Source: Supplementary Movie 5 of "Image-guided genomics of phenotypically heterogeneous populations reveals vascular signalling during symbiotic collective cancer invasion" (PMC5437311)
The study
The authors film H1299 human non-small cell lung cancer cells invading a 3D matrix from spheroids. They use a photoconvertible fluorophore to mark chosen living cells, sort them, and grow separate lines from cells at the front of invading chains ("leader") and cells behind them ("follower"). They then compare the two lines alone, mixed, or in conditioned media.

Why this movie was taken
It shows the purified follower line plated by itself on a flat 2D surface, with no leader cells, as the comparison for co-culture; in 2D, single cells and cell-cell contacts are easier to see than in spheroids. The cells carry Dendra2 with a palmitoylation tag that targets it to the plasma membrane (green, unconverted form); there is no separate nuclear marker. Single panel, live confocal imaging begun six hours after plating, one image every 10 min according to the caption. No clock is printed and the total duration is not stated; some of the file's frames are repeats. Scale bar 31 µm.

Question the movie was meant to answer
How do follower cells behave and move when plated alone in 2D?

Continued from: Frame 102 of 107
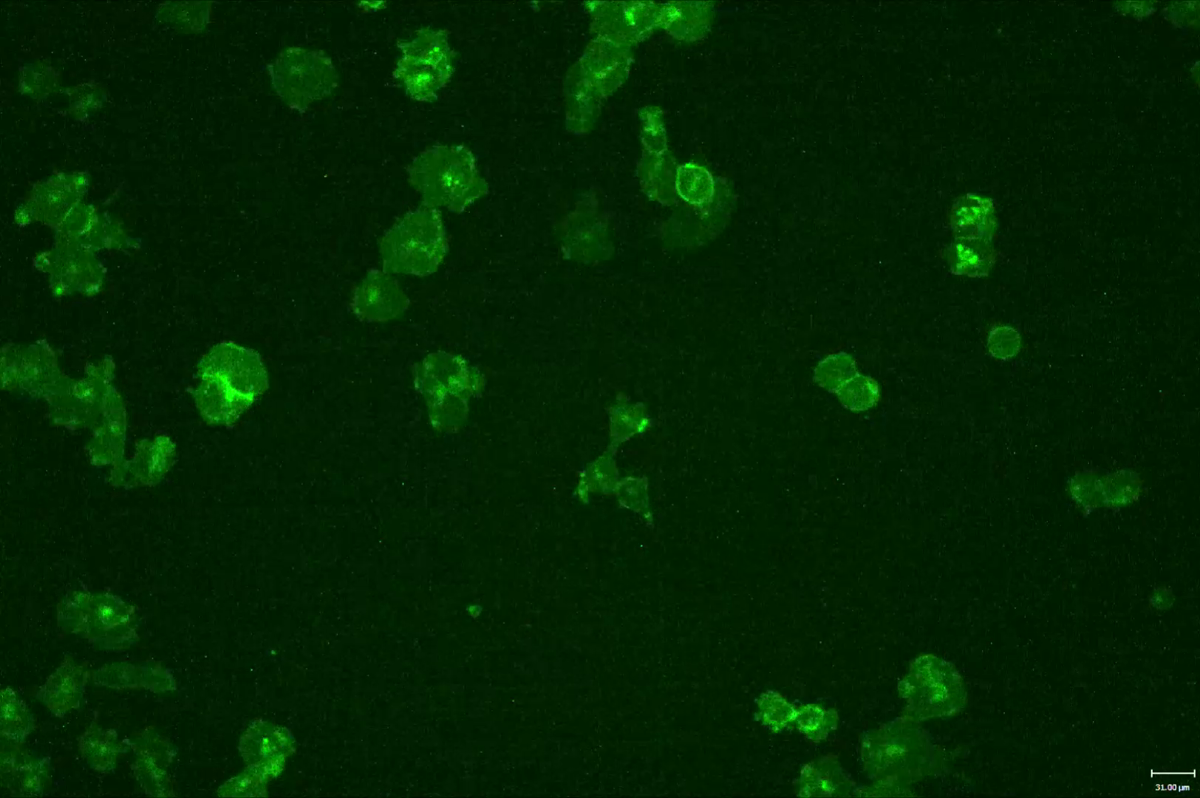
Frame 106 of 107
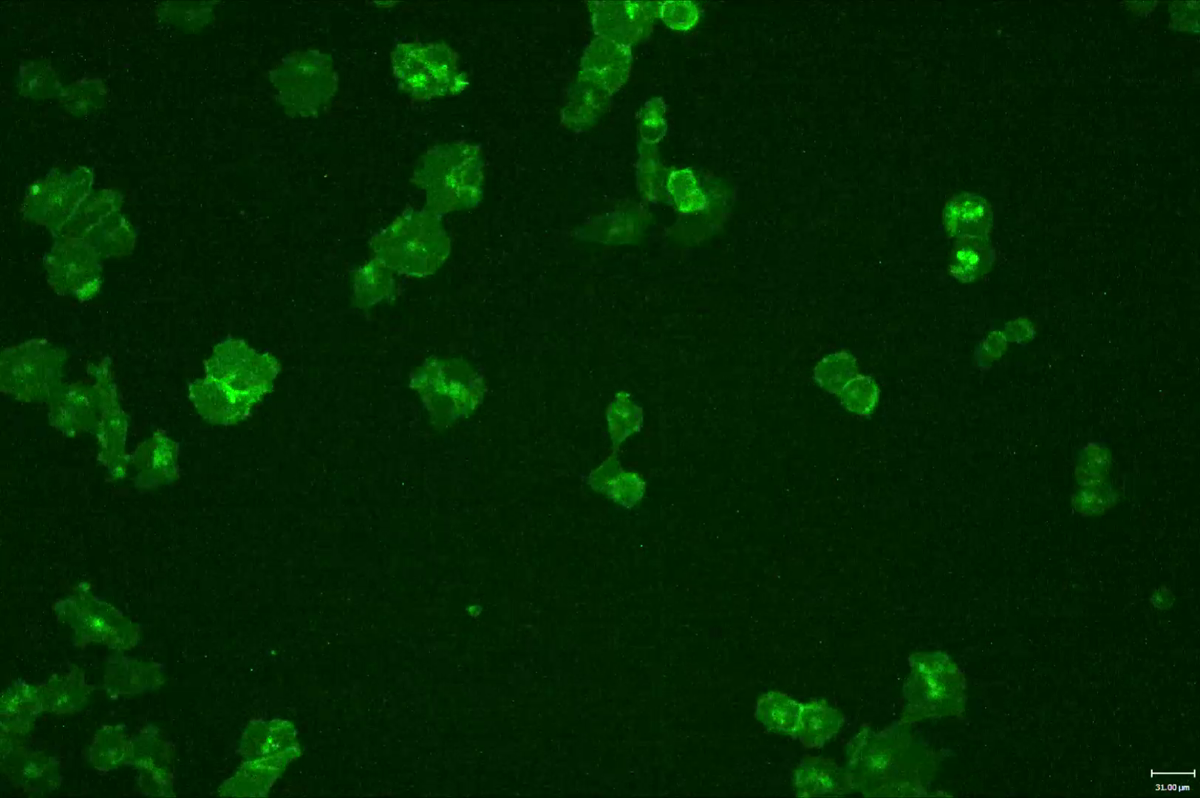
Followers go on dividing to the end of the movie, and their daughters tend to stay in contact at first. The tailed cell was mitotic this time: it holds a smooth sphere, then cleaves within about one frame into two small touching cells that begin to put out lobes. The daughters of the formerly fan-edged cell lose their ragged edges and flatten side by side. Those in the upper-left cluster spread along straight, nearly parallel borders, probably as adhesion lengthens once mitotic tension falls.

Growth by approach continues too: the faint cell beside the upper-right cluster elongates and moves about 20 µm back to its edge, tapering behind. The round cell in that cluster turns angular, so cytokinesis or re-spreading is possible. A cell at the top rounds up, perhaps for mitosis.

The far-right pair contracts and swings through roughly a right angle without parting, and the central trio's tether holds. Followers alone therefore divide, crawl briefly and form changeable groups, with no sustained collective direction.

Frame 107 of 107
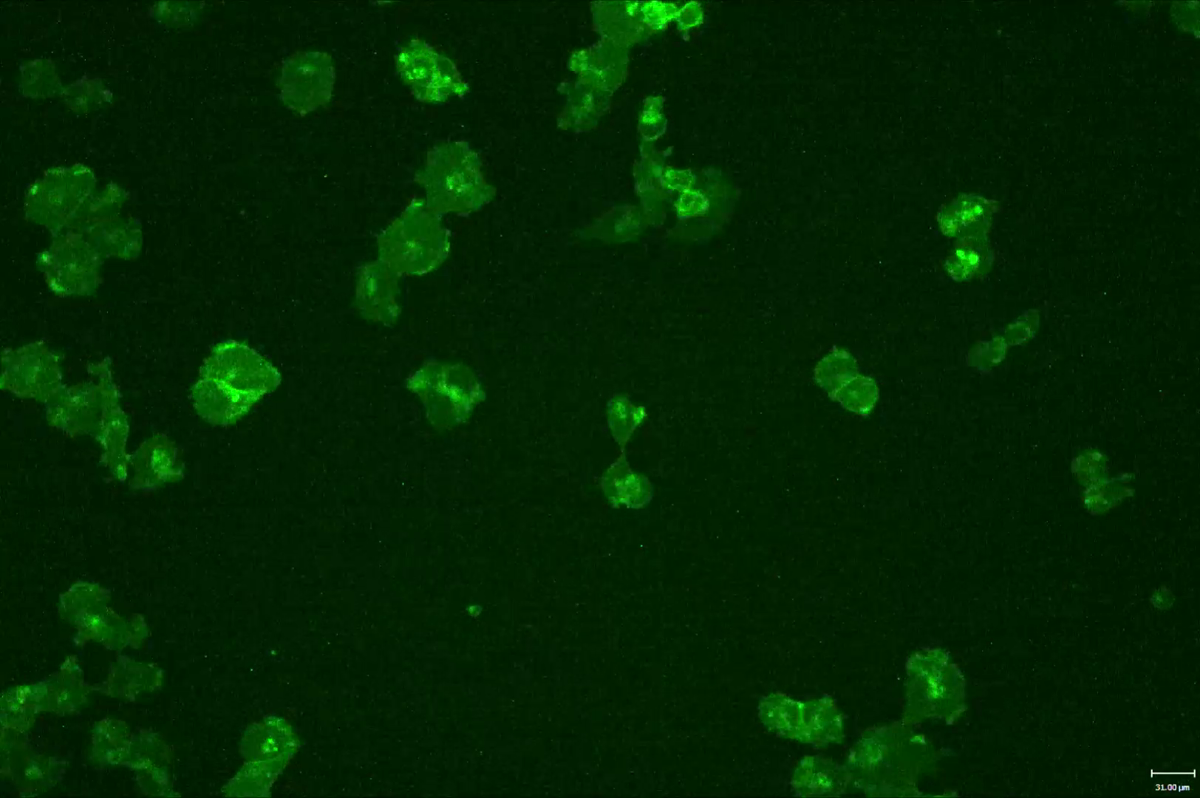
Two more follower divisions appear to finish in this last step. In the upper-right cluster, the angular cell is replaced by two small, bright-rimmed bodies, so cytokinesis is now likelier than re-spreading. At the top, the sphere gives way to a small ring and a bright, lobed body against the chain, probably two daughters, although overlap hides the cleavage.

Recent daughters keep re-spreading. The tailed cell's pair put out lobes while still touching. In the upper-left cluster, the straight borders fade and the outer edges become lobed, yet the cells stay together, so some of those lines may have been membrane folds as well as junctions.

Elsewhere, one member of the far-right pair extends a process outward without leaving its partner, and the central group's lower end becomes compact while its tether persists. A lone cell near the top left draws in its skirt, perhaps before mitosis. Protrusion thus remains active to the end, but mainly reshapes cells and contacts locally.

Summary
Each follower attaches to the surface, pushes out short-lived protrusions, contracts and periodically divides; groups reflect adhesion balanced against these pulls. Every sixth frame is a repeat, leaving 89 distinct images; at 10 min per image the movie spans about 14.7 h, ending about 21 h after plating.

At frame 1 most cells are single and modestly spread. The first cleavage comes by frame 4, eight cells divide around frames 45–57, more divide at frames 68–72, and five at frames 101–107: about twenty in all, two of them only probable. Daughters usually re-spread while touching, sometimes forming broad, straight borders, as in the left sister pair from about frame 52. Two cells divide inside groups without breaking them up (frames 72 and 101).

Between divisions, cells mostly reshape in place or crawl in bursts of about 20–40 µm, occasionally 60–75 µm. Contacts form by short approaches, then stretch, break or re-form: the tailed cell joins a sister pair at frame 69 and leaves by frame 78. By frame 107 more cells sit in pairs, chains and small clusters, but membership changes and no group migrates together.

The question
Plated alone in 2D, followers survive, proliferate and mostly move weakly and without coordination. Cells that could be followed singly moved a median of about 5 µm net per hour, and one in ten measurements exceeded about 20 µm; one lone upper-left cell stays within roughly 17 µm throughout. Motility is not absent: one cell crosses about 75 µm in an hour (frames 1–9), and the tailed cell crawls repeatedly (frames 29–90) but stalls or turns. Small groups form through retained daughters and short approaches (frames 45–69), and rearrange without shared direction (frames 74–96).

The movie answers this descriptively for one field but only partly explains it. Single-cell tracking leaves out touching cells, and no leaders appear here. In the study's co-culture movie, long spindle-shaped cells appear and separable cells shift about 9 µm per hour if the magnification matches, but weak red signal prevented sorting leaders from followers. Neither field shows whether leaders cause the difference, and 2D behaviour may differ from 3D invasion.

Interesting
First, sister contacts often outlast contacts made by approach: at least seven sister pairs born at frames 11–57 stay joined to the end, whereas the tailed cell soon leaves its partners. Inherited proximity may strengthen junctions. Low to moderate confidence: the upper chain's sisters part for a while (about frames 22–36), others near the larger cluster and at the lower left also part, and the upper-left cluster, built by approach, lasts from about frame 34. Track lineages and contact lifetimes with a junction reporter.

Second, some cells round and re-spread without dividing. The cell below the central pair does so again and again (for example frames 11, 44, 62, 70 and 82), sometimes just after touching the pair, but also with no partner near (frame 44). Contact may therefore trigger some collapses, while repeated cell-intrinsic RhoA–ROCK contraction could explain all of them. The rounding is certain; its trigger is a guess. Compare contacting and isolated cells using a RhoA sensor, ROCK inhibition and a cell-cycle reporter.

Third, at frame 102 a daughter spreads toward the side where retraction fibres had been. In other cells daughters re-spread along such fibres into the mother's footprint, and oncogenic Ras weakens this by severing them (PMC7614879). Low confidence here, from one example. Image integrins through mitosis, sever fibres by laser or use micropatterns, and measure daughter direction.

